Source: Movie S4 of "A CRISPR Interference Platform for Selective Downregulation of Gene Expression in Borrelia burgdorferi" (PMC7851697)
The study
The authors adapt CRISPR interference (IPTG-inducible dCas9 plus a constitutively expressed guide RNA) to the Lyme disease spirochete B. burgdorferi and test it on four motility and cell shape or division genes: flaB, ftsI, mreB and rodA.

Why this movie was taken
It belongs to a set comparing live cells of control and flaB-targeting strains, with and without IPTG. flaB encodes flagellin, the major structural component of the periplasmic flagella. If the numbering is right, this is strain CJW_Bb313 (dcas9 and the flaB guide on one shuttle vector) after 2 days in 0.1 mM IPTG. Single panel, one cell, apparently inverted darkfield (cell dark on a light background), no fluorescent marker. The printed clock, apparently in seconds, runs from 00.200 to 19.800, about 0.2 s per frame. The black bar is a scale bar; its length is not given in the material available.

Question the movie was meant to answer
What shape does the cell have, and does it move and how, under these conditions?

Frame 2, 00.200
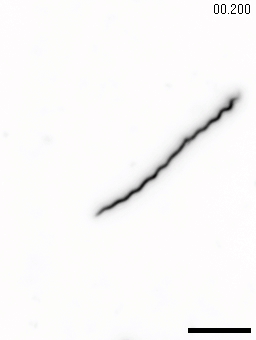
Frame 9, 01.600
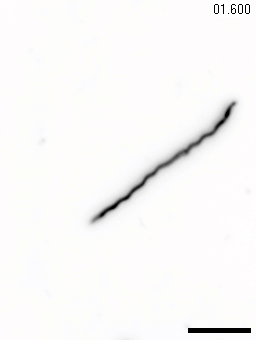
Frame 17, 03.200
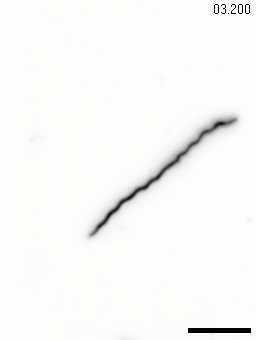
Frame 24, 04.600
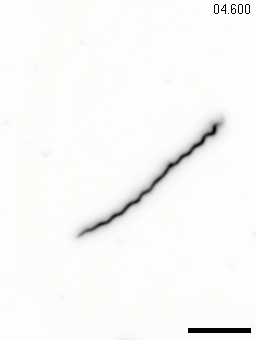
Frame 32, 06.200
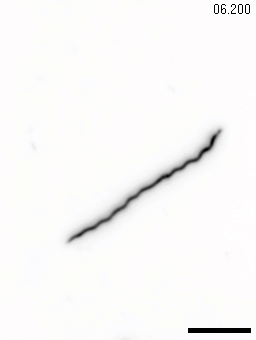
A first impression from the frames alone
The shaft keeps a fine helix that appears to have one handedness throughout, instead of a smooth rod or a flat wave. Seen: crests about 0.28 bar apart persist at all roll angles and shift by about one spacing per turn toward the lower pole, both above and below the kink. Because the body rolls as one piece, the same crest direction on both sides means the same handedness on both sides. Known: flaB nulls are straight rods and wild-type cells are flat waves. Inference: a low number of filaments, or flagella reaching from one or both poles, may impose a shallow helix where a full ribbon imposes a flat wave. Alternatively, the wall itself may have grown into a helix while flagella bent it and may keep that shape after they thin out. The second idea, a peptidoglycan memory of lost flagella, would be new for Borrelia. Strain and treatment are inferred from file order.

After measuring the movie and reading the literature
Flagellin-depleted Lyme spirochetes form a thin corkscrew
In both flagellin-depleted Lyme disease bacteria that rolled enough to be tested (2 of 5 such cells viewed), the nearly straight body carries a very shallow corkscrew of one handedness along both halves, while one end keeps a larger, nearly flat wave.

Not tested, first: normal cells could not be reconstructed, so the helix is not shown to be absent from them; and neither flagella nor wall is visible, so the cause is open.

Borrelia burgdorferi is normally a flat wave because flagella wrap its flexible cylinder; without them it is a rod. The paper lowers flagellin by CRISPRi and describes straightened cells with some flat wave left. The first reader saw a fine helix in the shaft in Movie S4. That is right.

The 30 um cell rolls about 3.4 turns in 20 s. Crests are 2.83 um apart overall, closer in the upper shaft. A rolling flat wave should fade and return in place; a rolling helix should show crests travelling one spacing per turn at constant size. With the roll angle taken from the slow bends of the cell, crests advanced 3.36 and 3.40 spacings on the two sides of the kink. The helicity score (0 flat, 1 circular) was 0.94 and 0.99 with one sign on both sides, and 0.27 near the upper pole; a simulated flat wave gave 0.005. Splitting the movie or changing the filter did not change this. The radius is about 0.09 um. Left or right cannot be said.

Count: 2 of 2 depleted cells with full turns, out of 5 viewed. In S5, each shaft half scores 0.96-0.97 with the other half's phase and one end is planar; a cruder phase from its slow bends gives only about 0.57-0.67. The two S7 cells carry a similar wave but do not roll. S8 turns too little, with a wave too small, to count. Controls S1 and S3 show apparent amplitudes of 0.6-0.8 um in sharp frames.

The cause is inferred. Thin residual flagella would fit the pitch, and the authors propose that fewer flagella leave a smaller wave. But they found no filament around midcell in induced cells, and both cells shown have bare centres, one gently bent, while the helix runs through both halves here. That raises the wall-shape idea to about 0.3, still untested; rod-shaped filament-less mutants and nearly straight S8 speak against it. Debris drifts with the cell, so screw swimming is not shown.

The small wave is therefore in the paper; its helical form is not, in the text and figures read. The nearest other phenotype is the flhG mutant with disordered flagella. The flaB null, fliH/fliI and elastic-model papers could not be opened, so novelty is provisional.

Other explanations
1. Weakened planar wave in a rolling cell: predicts fixed nodes and helicity near 0. Contradicted in the shaft, true at the pole. 0.04 for the shaft.
2. Actively propagating planar wave: a simulated 1:1 case fitted with R2 0.09 against 0.94; lock to roll at 1.00 through pauses argues against. 0.04.
3. Tracking, blur or darkfield artefact: planar pole in the same frames, synthetic and permuted controls, filter and half-movie checks argue against. Under 0.03.
Rivals for the cause:
4. Wall (peptidoglycan) shape, including memory of lost flagella. For: bare centres of induced cells by cryo-ET, one of them gently bent where bare (Fig S6B panel b); two S7 cells with no visible roll keep a similar wave. Against: filament-less mutants are rods and S8 is almost straight. S6B bending could be from the grid. Untested, about 0.3.
5. Slight axial twist present in normal cells but hidden by the large wave. Untested because S1 and S3 failed; about 0.25, and it can coexist with the others.
6. Screw swimming: not shown. Debris drifts (-0.57, +0.62) px/frame against the cell's (-0.84, +0.98), with wide scatter.

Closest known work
Nearest opened: PMC7851697 (source; passages, Fig 4, Figs S5-S6): straightened cells with a reduced flat wave. New here: the shaft wave is a circular helix, not flat, of the same handedness on both sides, in 2 of 2 testable cells.
PMC13712777 (FlhG; passages opened): 2-15 flagella per pole without ribbons, over 70% rod-like cells of 39 um, under 30% short 'spiral' cells. Similar heterogeneity; no helix of the long rods in passages read.
PMC7225975 (review; passages opened): Borrelia flat wave, about 2.8 um, left-handed flagella. Same pitch range, planar.
PMC10802407 (FlgV; passages opened): fewer, shorter filaments and longer conjoined cells; no helix in passages read.
PMC8609358, PMC8517470 (collar, BB0259; passages opened): rod-shaped mutants.
Not openable: PMC4436065 (fliH/fliI), PMC27125 (flaB null), guessed id PMC2711409 (elastic model). From memory only, a lead: the elastic model explains the flat wave from helical flagella on a rod and may contain helical solutions; older electron microscopy may describe axial twist.

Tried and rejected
Absolute handedness: not recoverable. Controls S1 and S3: crest phase listed in sharp frames but no independent roll phase. S7: no roll. S8: partial roll, amplitude 0.02-0.03 um, inconclusive. S5 with bends-only phase: weaker score, reported above. Whole-image cross-correlation for drift locked onto fixed pattern; replaced by 44 tracked specks. Brightened view clipped the cell. S2 and S6 not opened (five-movie limit). Literature limited to the open collection, mostly passages.

